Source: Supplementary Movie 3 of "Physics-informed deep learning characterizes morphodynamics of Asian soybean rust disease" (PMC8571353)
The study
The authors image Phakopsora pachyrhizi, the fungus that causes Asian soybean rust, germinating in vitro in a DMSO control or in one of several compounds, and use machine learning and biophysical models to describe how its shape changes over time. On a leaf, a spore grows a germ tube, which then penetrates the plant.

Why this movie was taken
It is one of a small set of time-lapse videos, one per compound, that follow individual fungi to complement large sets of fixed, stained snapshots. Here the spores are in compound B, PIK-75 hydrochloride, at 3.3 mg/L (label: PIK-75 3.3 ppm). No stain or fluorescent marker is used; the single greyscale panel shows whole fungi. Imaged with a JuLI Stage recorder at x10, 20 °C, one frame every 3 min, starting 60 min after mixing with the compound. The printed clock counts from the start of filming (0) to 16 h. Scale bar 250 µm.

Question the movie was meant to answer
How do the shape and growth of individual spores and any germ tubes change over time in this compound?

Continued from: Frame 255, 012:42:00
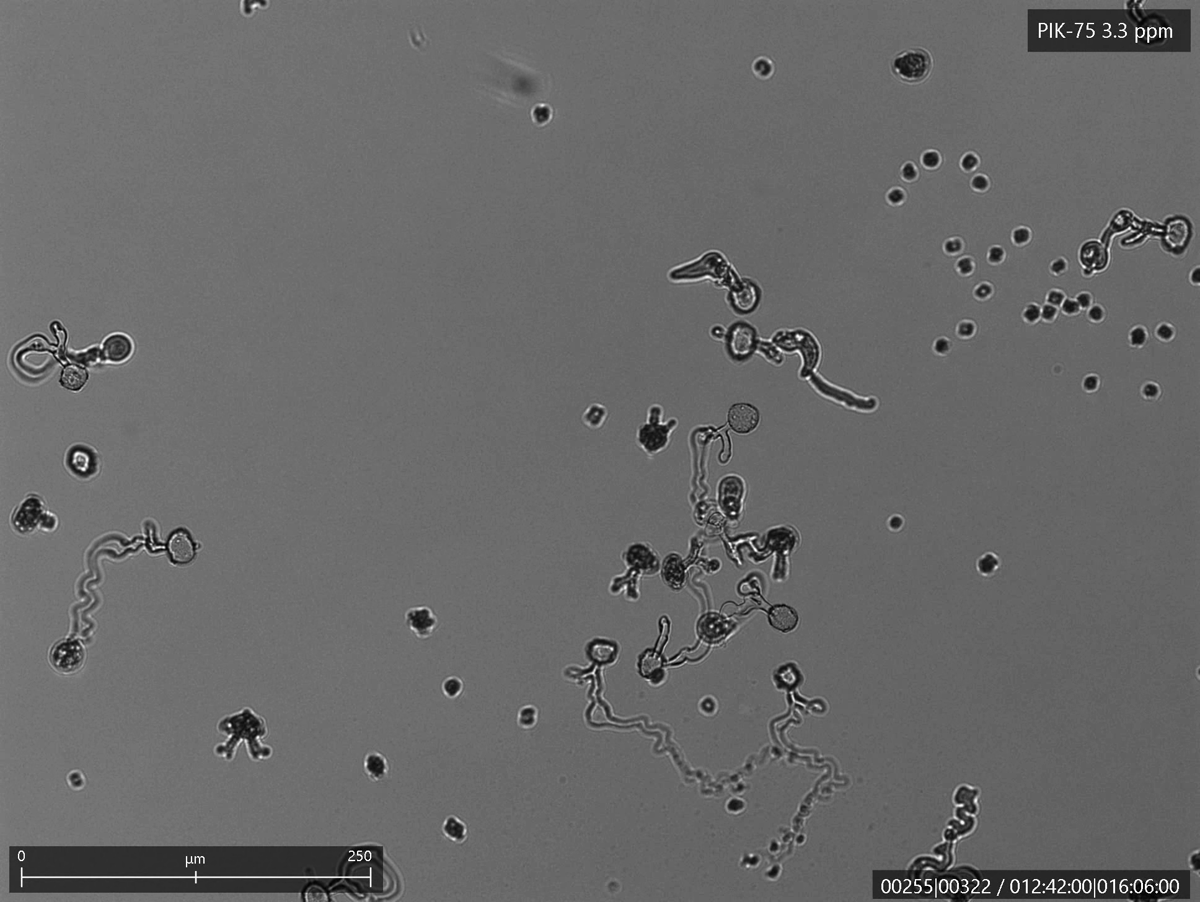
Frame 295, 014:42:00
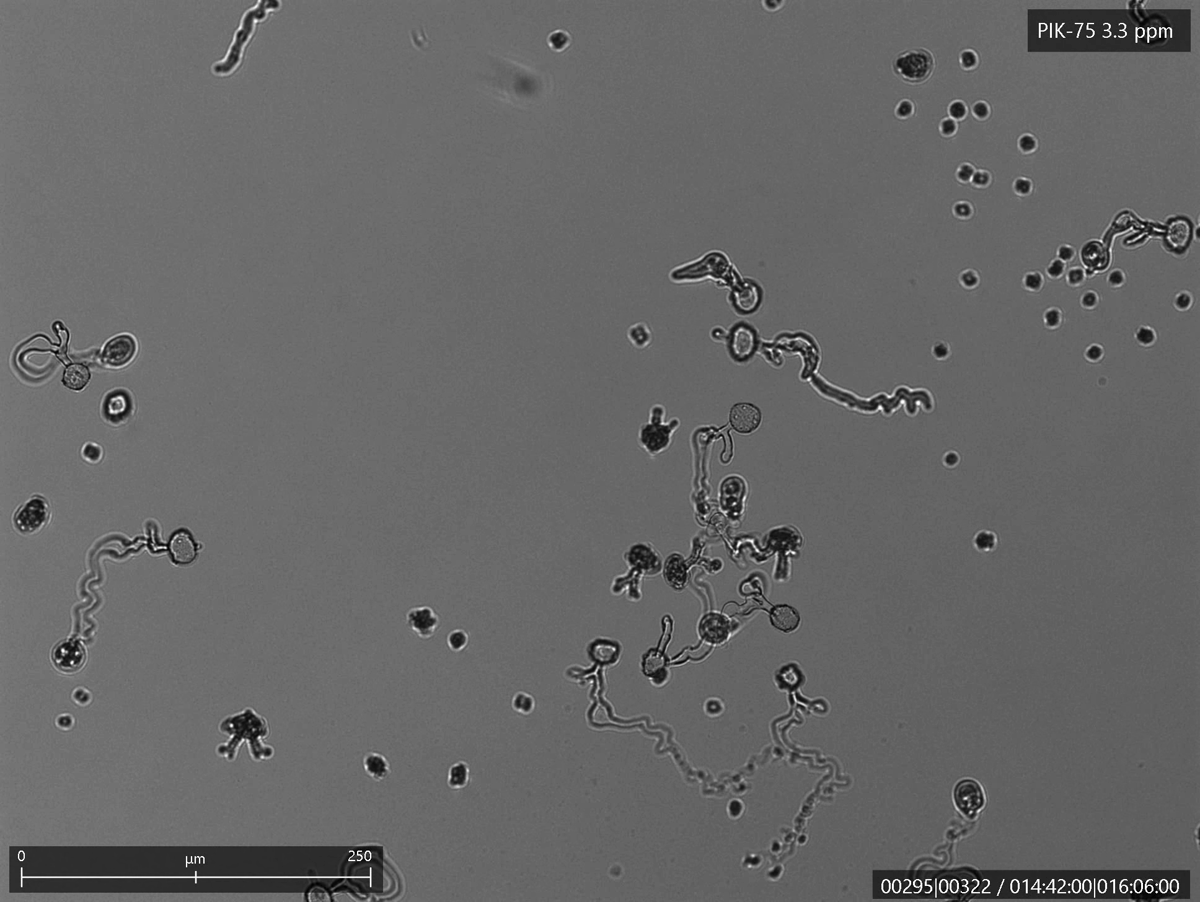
The resumed germling above the central group shows that its growth machinery still works while its steering fails. Its new tube is nearly straight at first, kinks at the tip from about 13:03–13:21, then lays down successive tight bends, advancing about 40 µm net along a longer path. The regular turns suggest the vesicle-delivery centre is repeatedly displaced to one side and then corrected, although surface contact could contribute. Sustained hypha-like growth makes the penetration-peg reading less likely than a repolarised club.

At the lower right, the already widened tip of a knobbly tube rounds up by about 13:03. By 13:42 it is a terminal cell, later about 25 µm long, and the tube behind has paled, so cytoplasm has probably moved forward quickly into an appressorium-like cell. The looped far-left germling's end cell enlarges into an oval as its connecting tube finishes clearing.

Beside the central group, one prong of the thin forked process empties from about 13:03. Small lobes appear over the following 40 min at the far side of the dark spore it had reached. The process may have grown across beneath that spore, but the join is hidden, so an outgrowth from the spore itself remains possible.

At the top edge, another tube adds roughly 50 µm with only gentle bends, so steering loss is uneven. The collapsed tubes show no recovery.

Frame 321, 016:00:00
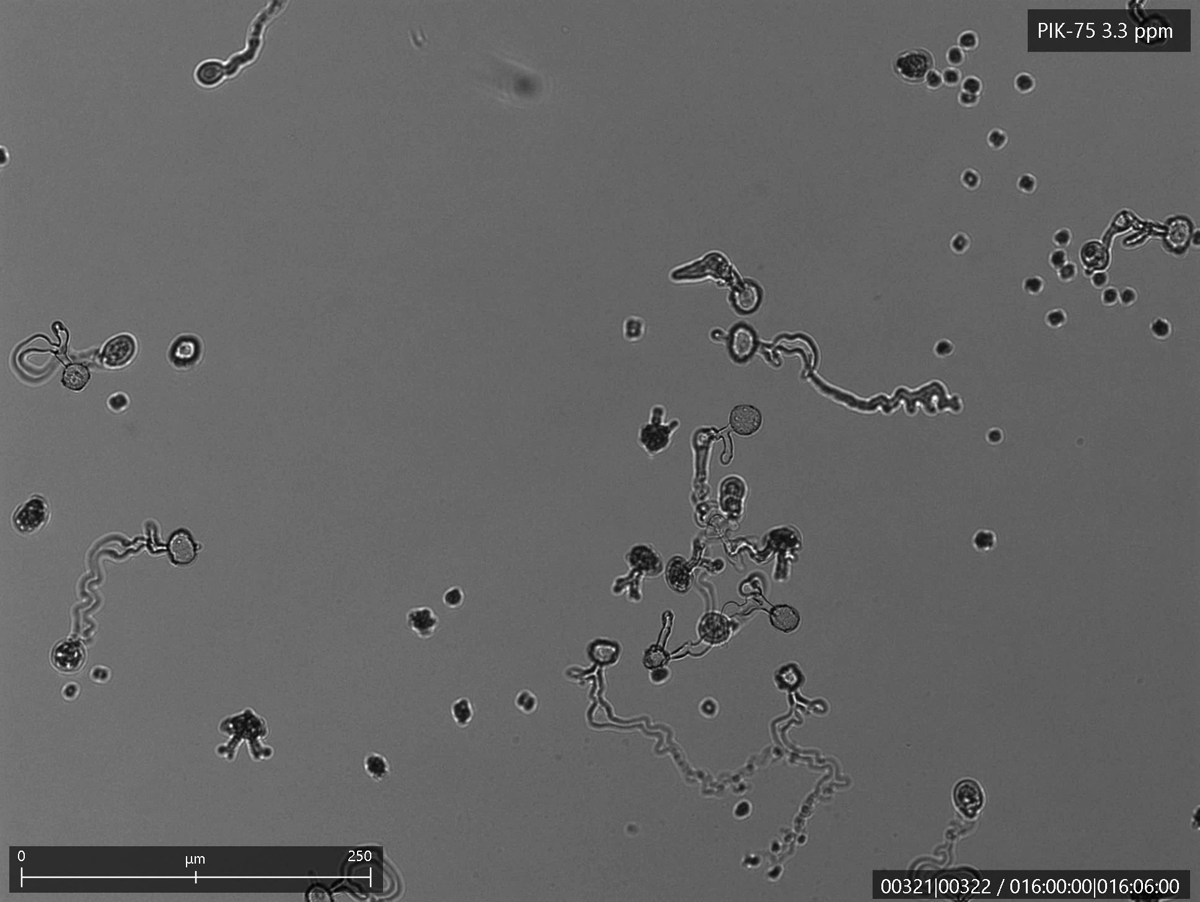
Terminal-cell formation is still starting this late. The gently curving germling at the top edge stops extending and its tip rounds up by about 15:09, then widens to roughly 20 µm by 16:00. Wall expansion has probably spread from a narrow apex over the whole tip. The tube next to the end cell still looks filled, but farther back it starts to pale from about 15:54, so cytoplasm transfer has probably begun and is incomplete. That sequence supports an appressorium-like identity, which remains provisional without a visible septum.

The resumed germling above the central group keeps its tight, regular bends, advancing about 20 µm net, close to its earlier pace. Its hooked club and the start of the new tube pale while the distal tube stays dense, so the living contents have probably followed the tip.

The older terminal cells hold their size, and the collapsed germlings do not recover. The paper's DMSO germlings also germinate, extend and round up, but they do so with single, smooth tubes and finish within about 5 h. The difference here therefore lies in tip focus, steering, timing and survival, and it accompanies PIK-75 treatment, although one movie per condition cannot name the target.

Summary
A rust germling spends its spore's reserves to build a tube. Turgor expands the tip, while vesicle delivery normally keeps wall growth narrow and directed. Most spores had opened pores at 0:00, several at two or more sites. By 1:09 many short tubes had forked into Ys, and by 2:42 many arms had swollen into clubs, probably because wall delivery split and then spread. Five germlings contracted and darkened abruptly in these first hours, each within one 3 min interval (0:24, 0:45, two at 1:06, 1:39), and stayed short. From about 3 to 5 h one arm usually won in the others and tapered back into a tube. Growers then zigzagged while their spore bodies cleared, as expected if cytoplasm moved forward. Several ended in rounded, appressorium-like cells: from about 5:42 at the far right, 7:33 in the far-left group and soon after in the central group, probably 9:42 just above it, 11:45 in the looped germling, 13:03 at the lower right and 15:09 at the top edge. Two long central tubes lost their contents abruptly, at 9:54 and 10:45. One paused club resumed growth at about 11:06.

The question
The movie answers the descriptive question clearly for the individuals in view. Spores germinate, fork early (0:00 to 2:42), then diverge. Growers make long, crooked tubes while their spore bodies empty (8:42), and several finish with a terminal cell (8:42, 16:00). Others collapse early (1:09, 2:42) or late (10:42, 12:42). Growth is therefore not blocked, but tip focus, steering and survival are often poor.

The compound's effect shows when this is set beside the paper's DMSO movie. There, germinated spores grow single, smooth, unforked tubes, mostly about 60–80 µm long at 1:09 against 20–35 µm here, and nearly all in view end in a round, dense cell by 4:42. Forking, swelling, zigzags, collapse and delay therefore accompany PIK-75 treatment. The target is not shown: there is no dose series or target readout, filming began an hour after mixing, and this is one field per condition. Septa, viability and penetration are not resolved, so appressorium identity and death remain inferences.

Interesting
1. Early forking was nearly population-wide here and not seen in DMSO, yet later tubes rarely split evenly. This could mean that polarity is fragile at first and then stabilises. The pattern is clear; the mechanism is a guess. Dye vesicles with FM4-64 and actin with a suitable probe during the first two hours, in DMSO and across doses.

2. One club above the central group paused for about seven hours, regrew at 11:06, then laid down regular tight bends. An oscillating growth centre could explain this, as could surface contact. I am confident of the bends but not the cause, and this is one germling. Track tip vesicles and curvature on different surfaces, and wash the compound out.

3. Failure was abrupt both early and late: at least seven germlings contracted or emptied within about 3 min. The two late ones were neighbours, one failing as they met and the other about 50 min later. Weak walls or membranes could link them all, while contact damage could matter only for the late pair. The timing is clear; the cause is not. Compare isolated with touching germlings using a viability dye, a wall stain and osmotic support.

